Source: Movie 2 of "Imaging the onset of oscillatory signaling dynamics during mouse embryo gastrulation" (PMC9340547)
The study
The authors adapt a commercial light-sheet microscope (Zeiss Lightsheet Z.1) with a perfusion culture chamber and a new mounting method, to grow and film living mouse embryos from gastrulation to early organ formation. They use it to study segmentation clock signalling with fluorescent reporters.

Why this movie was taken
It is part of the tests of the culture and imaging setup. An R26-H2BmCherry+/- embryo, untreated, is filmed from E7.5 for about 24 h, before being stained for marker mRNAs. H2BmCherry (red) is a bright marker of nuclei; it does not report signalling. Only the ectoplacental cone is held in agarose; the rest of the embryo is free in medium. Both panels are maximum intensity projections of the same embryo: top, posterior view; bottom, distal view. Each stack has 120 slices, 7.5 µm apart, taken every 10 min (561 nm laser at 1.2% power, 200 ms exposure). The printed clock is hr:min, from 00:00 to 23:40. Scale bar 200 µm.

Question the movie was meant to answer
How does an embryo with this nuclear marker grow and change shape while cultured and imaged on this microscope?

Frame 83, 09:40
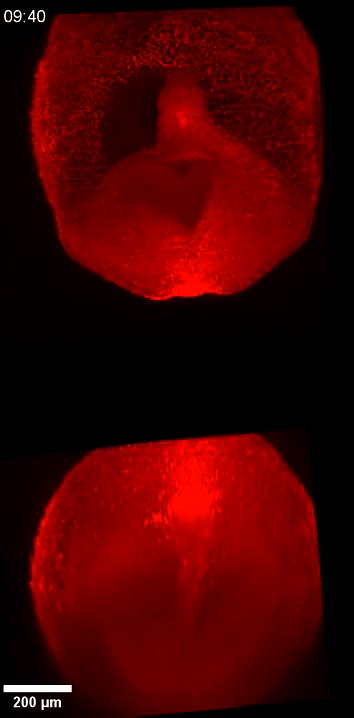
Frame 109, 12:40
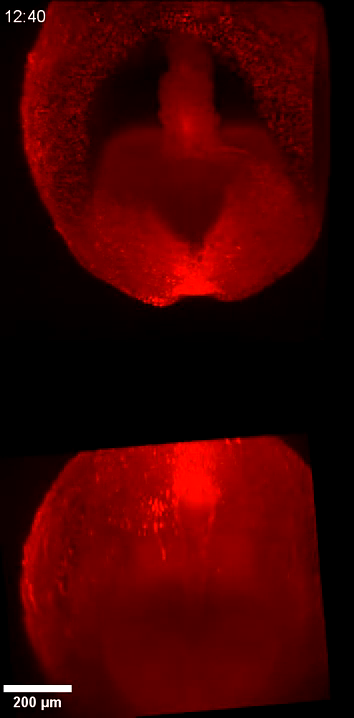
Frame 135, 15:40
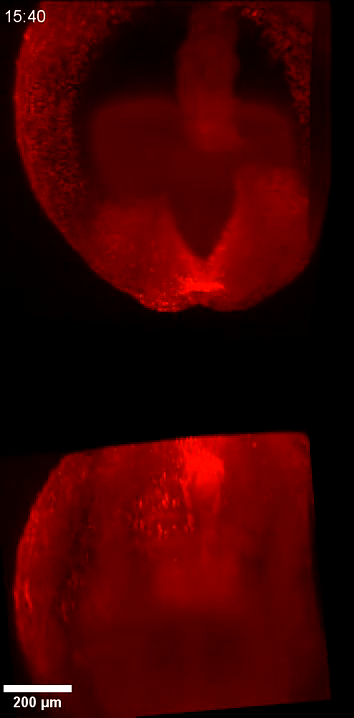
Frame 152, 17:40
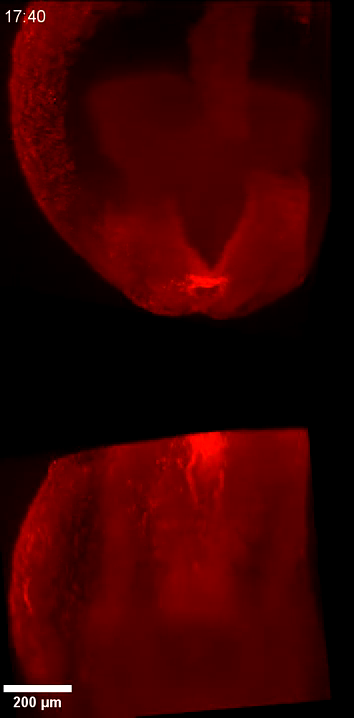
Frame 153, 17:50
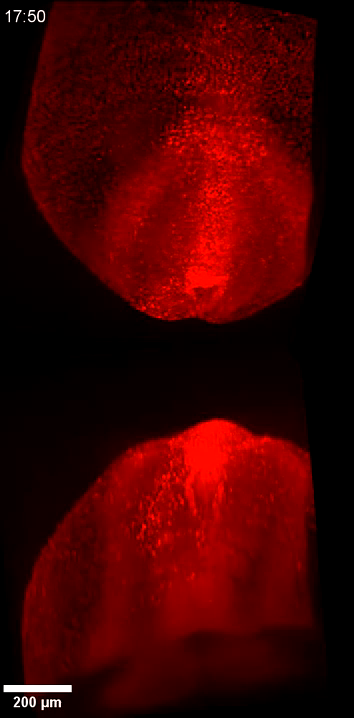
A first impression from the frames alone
A compact cluster of bright nuclei appears beside the node on one flank and spreads into a patch, with no equal partner. Seen: bright nuclei already fringe the streak. From about 08:50-09:20 a tight group stands out just lateral to its anterior end, on one flank. By 12:40 it is a broader patch, and by 15:30 its nuclei are separate points spread outward. The other flank keeps only scattered points. Known: definitive endoderm cells insert into the surface layer during gastrulation, and the node region later establishes left-right asymmetry. Inference: this could be a local burst of endoderm insertion or dispersal, or a division or death cluster, since condensed chromatin also looks bright. If the side is real, it precedes visible somites. Against a true asymmetry, the embryo is tilted, that flank lies lower, and some partner nuclei appeared after the view moved at 17:50.

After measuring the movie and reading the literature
One-sided nuclei beside node: probably uneven image sharpness
A patch of sharply resolved nuclei does appear beside the front of the primitive streak on one flank only, but nuclei on the other flank come into view when the imaging position is reset, so the one-sidedness is more likely uneven image sharpness at depth than biology, although the movie cannot fully rule out a real left excess.

What is missing comes first: without raw stacks, a view from the opposite angle or an endoderm, mitosis or death marker, neither cell identity nor cause can be proved, and one control went against a simple optical account.

The observation is real in this movie. Left exceeds right beside the streak tip in 48 of 48 unique frames 85-152, reaching 30.2/4.2 spots at frames 120-135 (montages 1, 13). Duplicated or spliced frames do not explain it.

Most evidence favours unequal visibility. The lateral rim at depth is sharper on the left in 6 of 6 sampled frames before the patch. At the view reset the counts go from 14/1 to 43/15 in one 10-minute step, too fast for growth, and the near-detector flank is then about equal, 19.3/21.3. The patch's anterior limit moves only about 3 um/h while the bright tip withdraws about 20 um/h, so part of the spreading is uncovering (kymograph).

Several measurements go the other way. Just after the reset, lateral control strips are about equal while the strip beside the streak remains 19.3/4.7, so a global left advantage is insufficient; the same holds at frames 148-152. Late on, right exceeds left in 11 of 13 frames from 186, but only because shallow bands are level; deeper bands stay left-biased (6.4/0.2). The nearest rim band is about equal early on. Lobe height does not follow the bias.

In Movie 4 spots are higher on the left in 11 of 11 sampled frames 320-420, on a lobe that hangs lower. In Movie 11, seen from the distal face, both flanks carry nuclei; left is higher in 17 of 17 sampled frames, but by no more beside the node (x1.6) than in control regions (x1.5-2.3), so that lean is not node-specific. Movies 3 and 5 cannot test it.

I put a mainly optical cause at about 60%, a real local left excess at 15%, and division or death at 5%. Seen: a left-biased set of resolved nuclei in this embryo. Untested: which cells, and which optical component. The claim covers this embryo and, more weakly, Movie 4.

The source text, Figs 1, 2, 4 and 5 and Figs S1-S4 do not report the patch; Fig. 3 was not opened. The nearest paper, PMC3704669, already reports shadows and resolution loss with depth in light-sheet mouse gastrulae; little is left as new.

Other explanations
1. Real local left excess or earlier surfacing of cells near the node: about 15%. For: paramedian-only bias after the reset and at 148-152, same side in Movies 2 and 4. Against: right nuclei appear within one 10-min step; in Movie 11 the node region is no more left-biased than controls; rim bias precedes the patch. Needs opposite-angle stacks.
2. Ordinary bilateral endoderm emergence seen well on one side: compatible with the main account; cell identity untested, no marker.
3. Division or death burst: about 5%. Bright tracks persist for hours in the depth kymograph; patch contrast (90th percentile 39-59) overlaps but later exceeds left-rim peaks (28-45; different statistics). Mitotic figures and pyknosis are not resolvable at 3 um/px, so not excluded.
4. Local damage, mounting distortion or a shadow from one piece of tissue: about 20% together with other unknowns. Paired somite stripes in Fig. 1Eii argue mildly against damage, but that this is the same embryo is inferred.
5. Splice or duplicates for frames 76-152: rejected.

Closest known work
PMC3704669 (opened, passages): light-sheet H2B-GFP mouse gastrulae to about 140 um depth, with stripe shadows and falling resolution from refraction and scatter. Same limitation; no left-right comparison. This is the nearest; what is left here is only a measured example of it making one flank look special.
PMC5898703 (opened, passages): simulated spatially varying blur and contrast loss in light-sheet images; no mouse data.
PMC3295824 (opened, passages): gut endoderm around the node and left-right relay; passages read report no one-sided accumulation of endoderm nuclei.
PMC10502153 (opened, passages): molecular left-right differences in late-gastrula mesoderm (BMP higher on the right); not nuclear patches.
PMC5450328 (opened, passages): definitive endoderm travels along mesoderm wings and intercalates; no side bias in passages read.
PMC11831138 (search listing only): asymmetric cell flows before the left-right organiser in chick.

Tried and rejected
Tilt as sole cause: does not track the bias. Global left sharpness as sole cause: fails after the reset. My first reading that the sides truly equalise late: narrowed, since parity holds only in shallow bands. First Movie 11 node detector caught scale bar and text, replaced. Lowest-edge values after frame 190 of Movie 2 and some late Movie 4 midlines are unreliable. Movies 3 and 5: no nuclear channel. Division or death: not testable at this resolution.

